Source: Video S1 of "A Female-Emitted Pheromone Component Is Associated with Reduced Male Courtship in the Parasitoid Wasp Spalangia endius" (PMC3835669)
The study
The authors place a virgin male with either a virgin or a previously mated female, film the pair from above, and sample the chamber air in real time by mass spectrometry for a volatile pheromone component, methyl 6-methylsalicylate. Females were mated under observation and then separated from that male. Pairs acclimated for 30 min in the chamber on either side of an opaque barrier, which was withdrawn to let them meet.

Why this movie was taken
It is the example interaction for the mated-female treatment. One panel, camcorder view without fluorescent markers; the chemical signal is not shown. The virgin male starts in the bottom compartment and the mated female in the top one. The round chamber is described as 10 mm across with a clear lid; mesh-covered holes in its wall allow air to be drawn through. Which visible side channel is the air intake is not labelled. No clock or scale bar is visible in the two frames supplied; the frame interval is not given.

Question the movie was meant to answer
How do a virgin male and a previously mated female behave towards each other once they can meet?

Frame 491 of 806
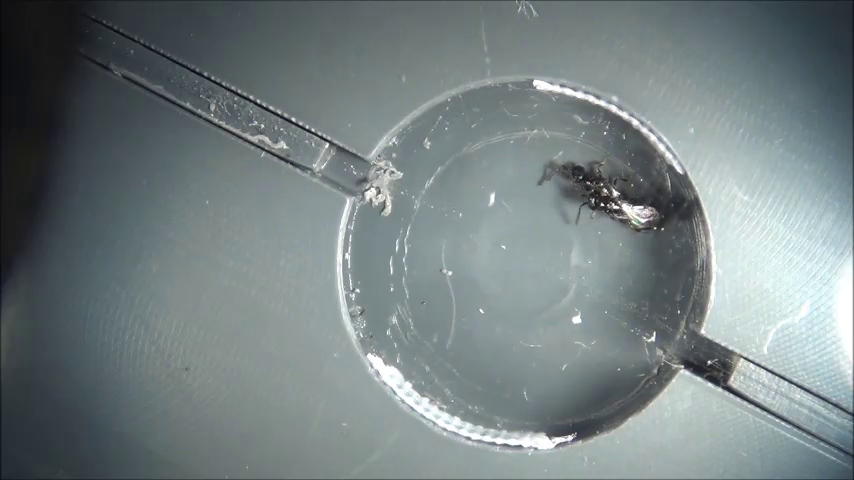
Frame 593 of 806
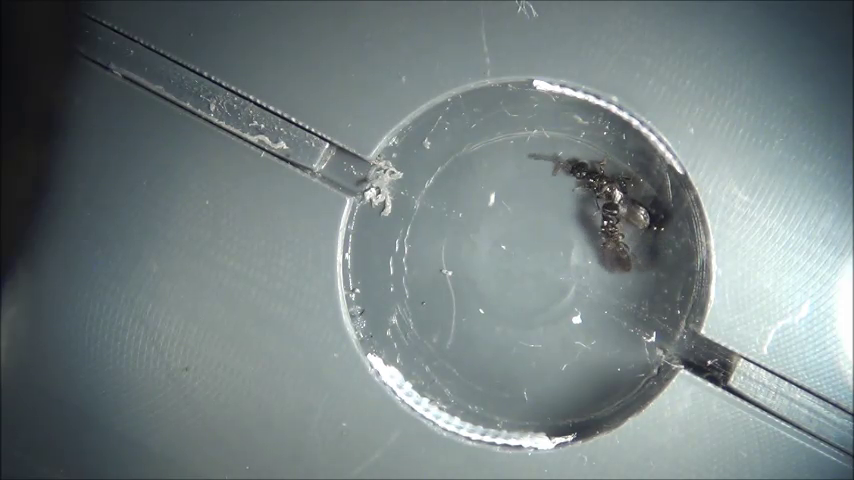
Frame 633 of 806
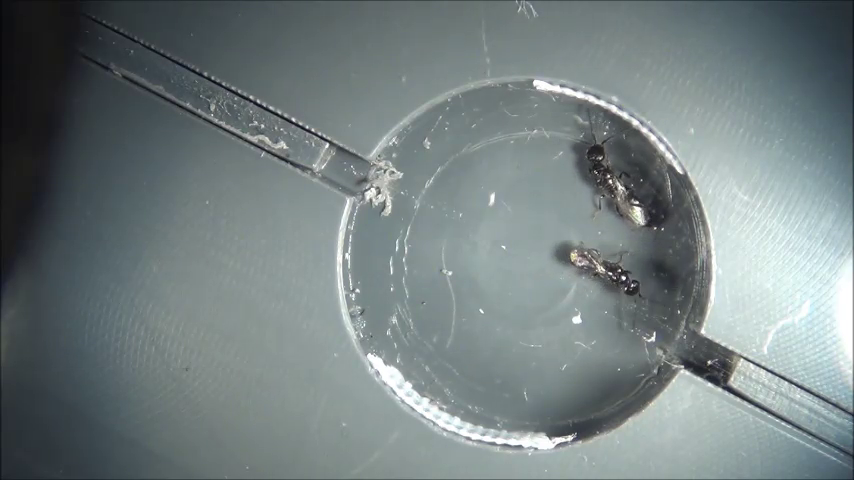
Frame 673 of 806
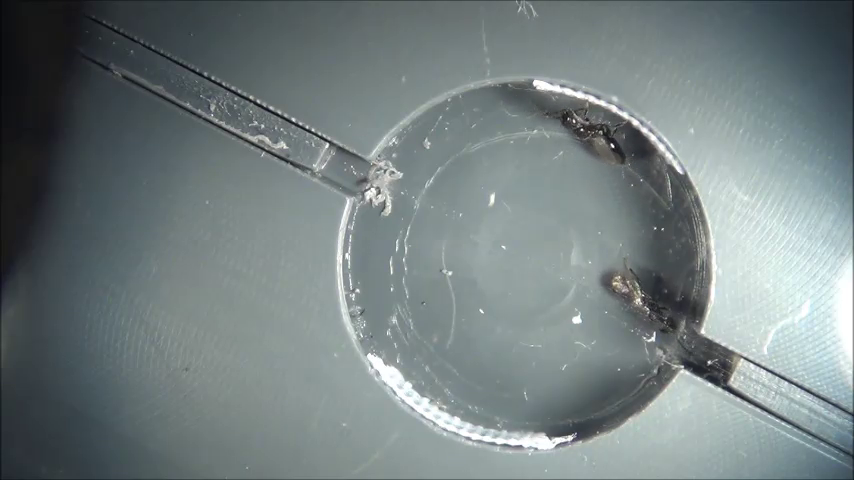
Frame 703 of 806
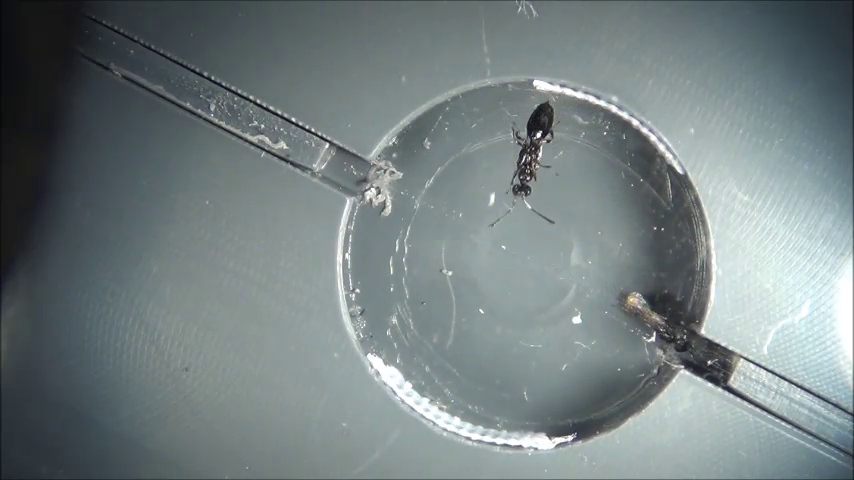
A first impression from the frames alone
The male's head passes the mated female's rear abdomen just before he turns his back on her. Seen: the male slides back along her flank (575, 593). By 598 his head is at or over the rear of her abdomen and wings. By 621 he is separate and pointing past her, and by 633 his back is to her. He does not court again. Inference: a last antennal or chemical check of her rear could give him the cue that ends courtship, which would point to an abdominal or near-field source of the deterrent. Alternatively, the path may simply be how a male slips off backward. The notes mention a last check only in passing and do not consider it as the decision point.

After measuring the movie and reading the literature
Rejected male wasp's antennae cross female's rear while leaving
In the one filmed exit, a courting male wasp began sliding off an already mated female about 30 frames before his antennae lay over her wing-covered rear, so that contact did not start his dismount, although it could still have influenced his decision not to return.

What cannot be tested comes first. There is 1 exit by 1 male in 1 movie, no virgin-female movie and no chemical trace in the clip. Why he left is not visible.

The observation is real. The male is aligned on the mated female's back until about frame 563. At 565-569 her right wing is uncovered as he shifts left, and by 577-579 he lies beside her, his head 0.46 of the way from her head to her wing tip. The head reaches 0.65 at 595 and 0.77-0.81 at 597-605. One or both antennae lie over her wing-covered rear abdomen at 595-605, and one still points at the wing rim at 611. He then rights himself and turns his back. The head stays 22-28 px from the wing tip at 597-605, and a top view cannot prove touch.

The interpretation was that this is the decision point. In the 1 of 1 exits seen, the slide starts about 30 frames before the antennae overlie her rear, so that contact did not start the dismount. The trigger acted by about 565 (inference). Pooled data in the paper also show more pheromone with mated females at wing-fanning and mounting, before any dismount (Figure 2).

Some measurements go against a merely passive pass. His head moves inwards at 593-597, and his clockwise turn pauses at 597-607 (+11, +12, +5 degrees), just while the antennae are over her rear. Earlier, at 461-493, he had moved to her left flank with his head beside her neck and thorax, and was back over her by 521-529. After the rear pass he did not return in the remaining 170 or so frames. A brief inspection that made the exit final remains possible; regaining footing while tilted would give the same pause. My attempt to time the end of push-ups failed and does not help either side. Against a front-abdomen deterrent, his head was over her waist and front abdomen at 285-325 and courtship went on.

The source paper pictures the moment as Figure 1e, 'retreats following pheromone release', with a matching movie legend. It does not list antennal contact or exit path among scored behaviours or name the body source. Rejected Nasonia males also dismount and stop courting.

Verdict: a confirmed, mostly ordinary detail of a published retreat. It neither shows nor excludes an abdominal source of the deterrent.

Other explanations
1. Last check at the rear that makes the exit final (about 15%). For: antennae over her rear at 595-605; inward head movement at 593-597 and pause in turning at 597-607; the earlier flank position at 461-493, with the head forward, was reversed, and this one was not. Against: he was already off; antennae overlie wings, with no touch of bare abdomen tip resolved; the pause could be the time needed to find footing while tilted; n = 1 with short follow-up.

2. Backing down for a copulation attempt that was refused (about 10%). For: push-ups typically lead to copulation in this species. Against: his abdomen points away from her tip at 591-605 and no abdomen curl under her is seen. Resolution would miss a brief attempt before 577.

3. This rear contact triggered the dismount itself (under 3%). Speaks against: order of events in the 1 exit seen. Volatile cues from her abdomen reaching him earlier, while mounted, are not tested by this.

4. Artefact. No duplicated frames; background change 0.12-0.32 grey levels against 9-11 in the wasp region at 561-607. Overlap seen from above does not prove touch.

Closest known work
Nearest: PMC3835669 (opened), the source, which pictures the same retreat in Figure 1e. Left as new: only the frame-level order and the 597-607 pause, in one male.

PMC4889652, Nasonia (passages opened): a rejected male dismounts and ends courtship. Same outcome; no rear check in the passages read.

PMC12511552, Anastatus japonicus, Eupelmidae (passages opened): males touch female antennae and thorax-abdomen regions during courtship; mated females refuse. Similar contact, but during courtship rather than at exit.

PMC4633539, Lariophagus (keyword search of the paper gave no match; opening seen): pteromalid courtship, nothing on exit found.

Seven searches found no open paper on the S. endius exit path. The older Spalangia behaviour papers cited by the source did not appear and were not read, so absence from print is not shown.

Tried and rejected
Timing the end of push-ups by frame difference and by a frame-alternation index failed. The index stays near 0.67-0.77 through 321-595 and falls to 0.65, 0.56 and 0.52 only after 595. That does not show push-ups ending before the slide, so it lends my reading no support; aliasing at every second frame, moving female parts and glare make it unusable.

My first account called the exit a smooth, routine path. The heading test came out against 'smooth': there is a pause at 597-607, so I lowered that explanation and raised the inspection rival.

Blurred wings at 595-615 could suggest renewed fanning; by eye they look like folded wings on a tilted male.

